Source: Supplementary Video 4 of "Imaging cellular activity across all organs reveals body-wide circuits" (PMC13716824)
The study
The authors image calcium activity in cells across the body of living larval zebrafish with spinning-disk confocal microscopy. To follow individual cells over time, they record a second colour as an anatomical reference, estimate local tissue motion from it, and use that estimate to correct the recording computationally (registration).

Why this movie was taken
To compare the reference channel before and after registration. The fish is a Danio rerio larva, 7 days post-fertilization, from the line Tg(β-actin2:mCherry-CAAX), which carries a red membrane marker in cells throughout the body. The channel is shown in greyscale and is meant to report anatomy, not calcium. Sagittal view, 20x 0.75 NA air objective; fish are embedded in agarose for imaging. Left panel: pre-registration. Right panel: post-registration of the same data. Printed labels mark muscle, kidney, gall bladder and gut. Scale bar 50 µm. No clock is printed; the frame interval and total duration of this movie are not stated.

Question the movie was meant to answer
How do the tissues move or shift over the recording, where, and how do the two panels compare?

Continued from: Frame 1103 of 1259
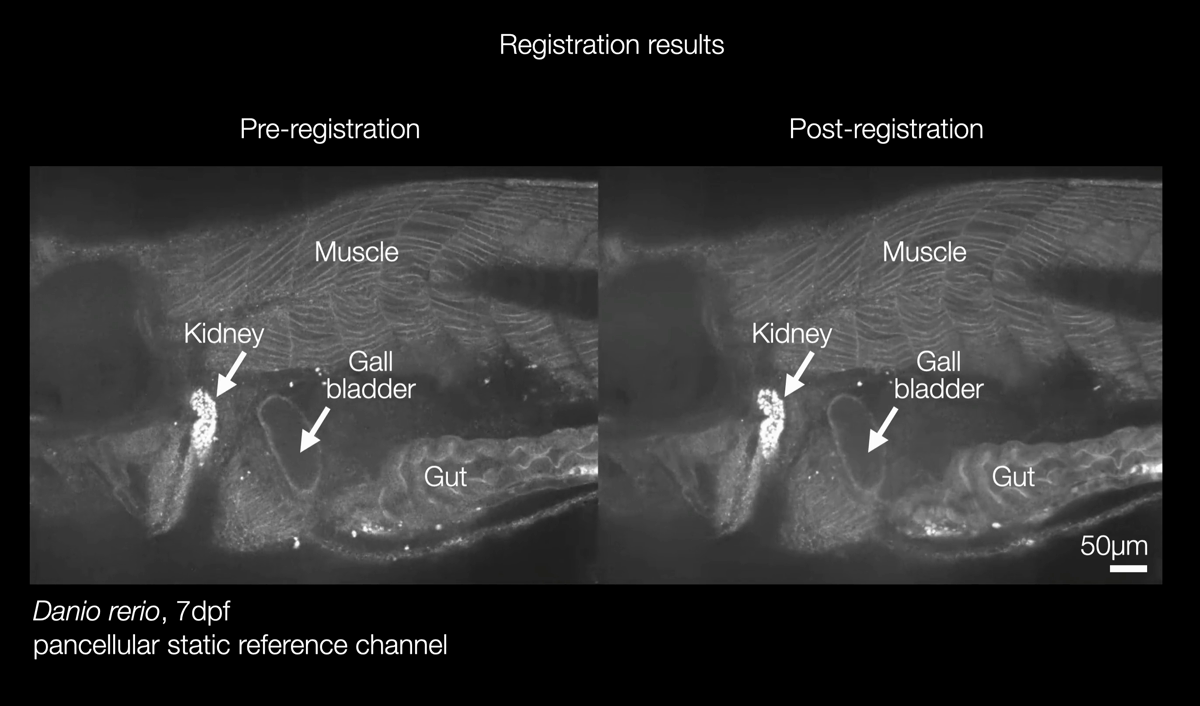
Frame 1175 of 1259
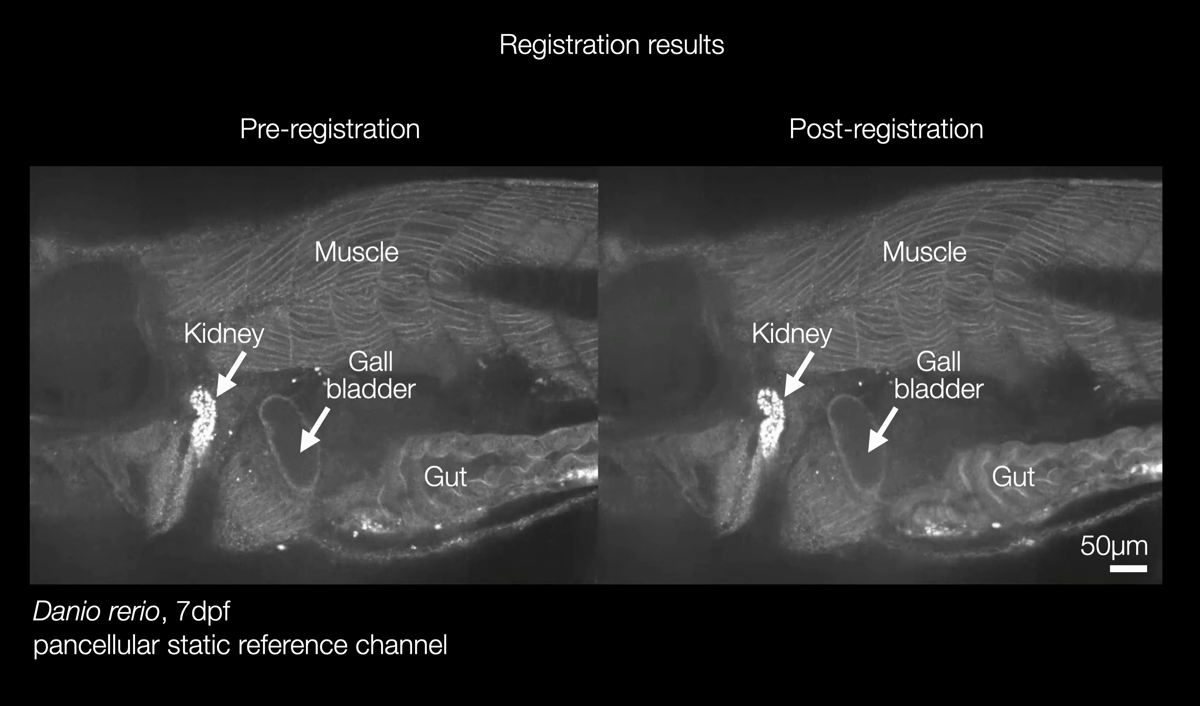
The larva's gut enters a second bout of abrupt contractions. At about frames 1117 and 1141, before registration, its folds blur and shift and the lumen narrows for a single step each time, then recovers; the other labelled organs make no matching jump. Smooth-muscle contraction is the likeliest cause, and as in the first bout the lumen starts to reopen afterwards. The same order twice, contraction bout and then opening, suggests one process, perhaps mixing or moving of contents followed by relaxation. Each episode is too brief to show whether it travels along the gut.

The gall bladder keeps its headward lean and width throughout, and the myotomes pause in their drift, so these contractions stay largely local to the gut.

The bright body at the ventral wall stays nearly fixed at first and then moves about 22 µm toward the head, without the nearby gall bladder following. Having gone the other way earlier, it behaves like a migrating cell, perhaps a leukocyte.

After registration, the contractions leave only slight traces, the lumen stays shut and the body is not visible.

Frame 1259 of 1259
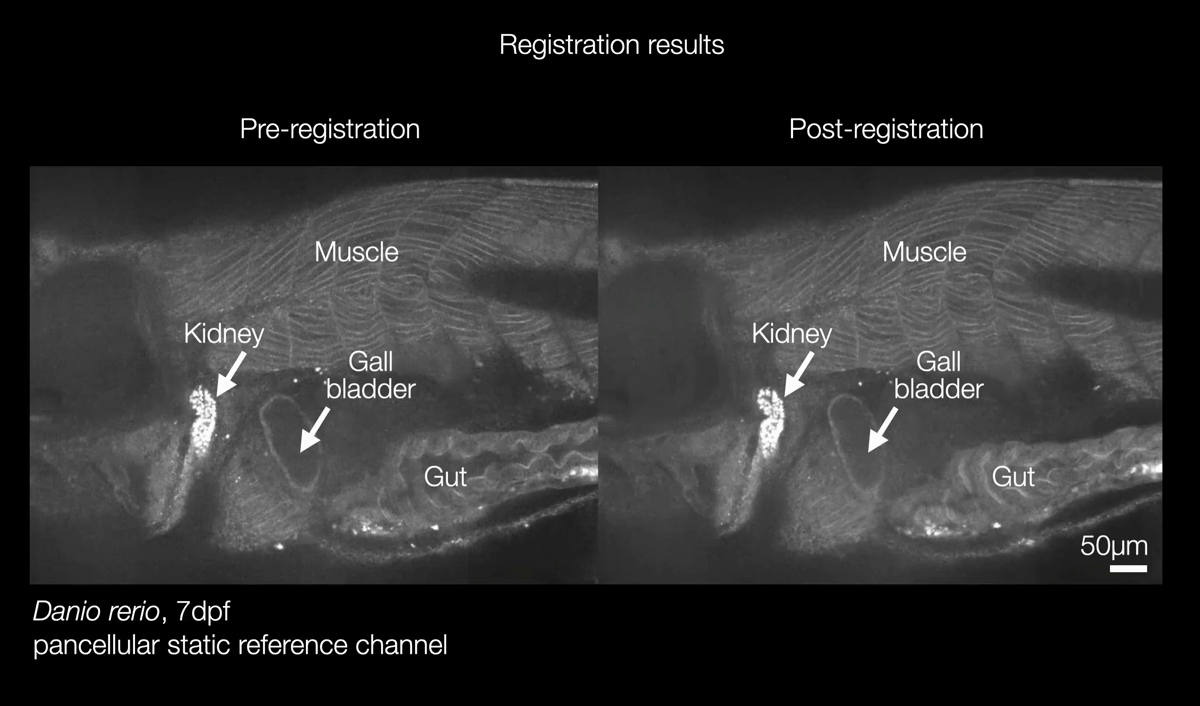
The larva's gut fills out a second time. Its lumen opens quickly and widens to about 1,800 µm² of visible space, exceeding the first opening, while the scalloped dorsal and ventral epithelia separate. Relaxation after the contraction bout, with fluid or gas entering, explains this best; the lumen itself is unlabelled, so its contents are unknown.

The gall bladder again responds as it did in the first opening: before registration, its dorsal end moves about 5 µm toward the tail, losing its headward lean, while its ventral end and width hardly change. The widening gut probably displaces it. The myotomes ease back by about 1.5 µm toward the head, and the kidney tubule stays put. The bright body at the ventral wall remains still.

Over the movie, two bouts of gut contraction are each followed by lumen opening and tailward tilting of the gall bladder, while the body wall drifts several micrometres and single cells wander. Registration removes gall bladder and muscle displacement almost completely. It also shows the gut closed and the moving bodies mostly absent, so real shape change and cell movement must be read from the uncorrected panel.

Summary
The larva's trunk joins a firm body wall to softer, more mobile viscera; mCherry-CAAX marks membranes, so it tracks anatomy rather than calcium. Frames 161 to about 310 are a held still. Once the recording runs, the organs stay nearly quiet to 449 while a bright body crawls along the ventral wall. The myotomes flick about 4 µm at 535. Abrupt gut contractions at about 595, 619 and 667 are followed by opening of the lumen, widest around 685–775, while the gall bladder's dorsal end moves about 7 µm tailward. The gut then slowly closes, nearly completely by about 1000, with one contraction near 835. A second bout at 1117 and 1141 is followed by a second, wider opening to 1259, and the gall bladder's dorsal end again moves tailward. Its width stays near 50 µm, so bile release is not evident. The myotomes drift up to about 8 µm tailward by 1103 and partly return; the kidney tubule moves least. Smooth muscle probably drives the gut changes, but no travelling constriction is resolved.

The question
Before registration, the gut shows the largest shape changes: brief contractions and two lumen openings (595–749, 1117–1259). The gall bladder slides and tilts by several micrometres, the myotomes drift steadily tailward and then partly back, and the kidney tubule stays within about 2 µm. After registration, muscle, kidney and gall bladder remain mostly within half a micrometre of their starting positions, so displacement is almost completely removed. The correction also removes biology: the lumen stays shut throughout, the starting folds remain, and travelling bodies fade or are missing, while one spot stays fixed below the posterior muscle. The corrected panel thus pulls the tissue toward the starting anatomy, probably by flexible warping; depth information or averaging over time could also contribute, and the movie does not say. Without a clock, speeds and contraction rates remain unknown, and the still at 161–310 tests nothing.

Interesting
First, two bouts of gut contraction are each followed by lumen opening and gall bladder movement. Zebrafish larvae generally show periodic, propagating gut contractions [PMC11708011], so contraction followed by relaxation and filling is plausible; confidence is high for the order, moderate for the cause. Faster smooth-muscle calcium imaging in depth stacks, with and without a contraction blocker, would test it.

Second, bright bodies move independently: one at the ventral wall travels about 23 µm tailward by 449, reverses, advances again and moves about 22 µm headward by 1175. These could be migrating leukocytes; confidence is high for independent movement, low for identity. mpeg1 or mpx reporters would test this.

Third, registration that closes an open lumen could misplace calcium signals from gut epithelium or mobile cells. This is a concern rather than a result. Applying the same correction to sparsely labelled gut cells and leukocytes, tracked separately in the raw images, would show whether each cell keeps its own signal.

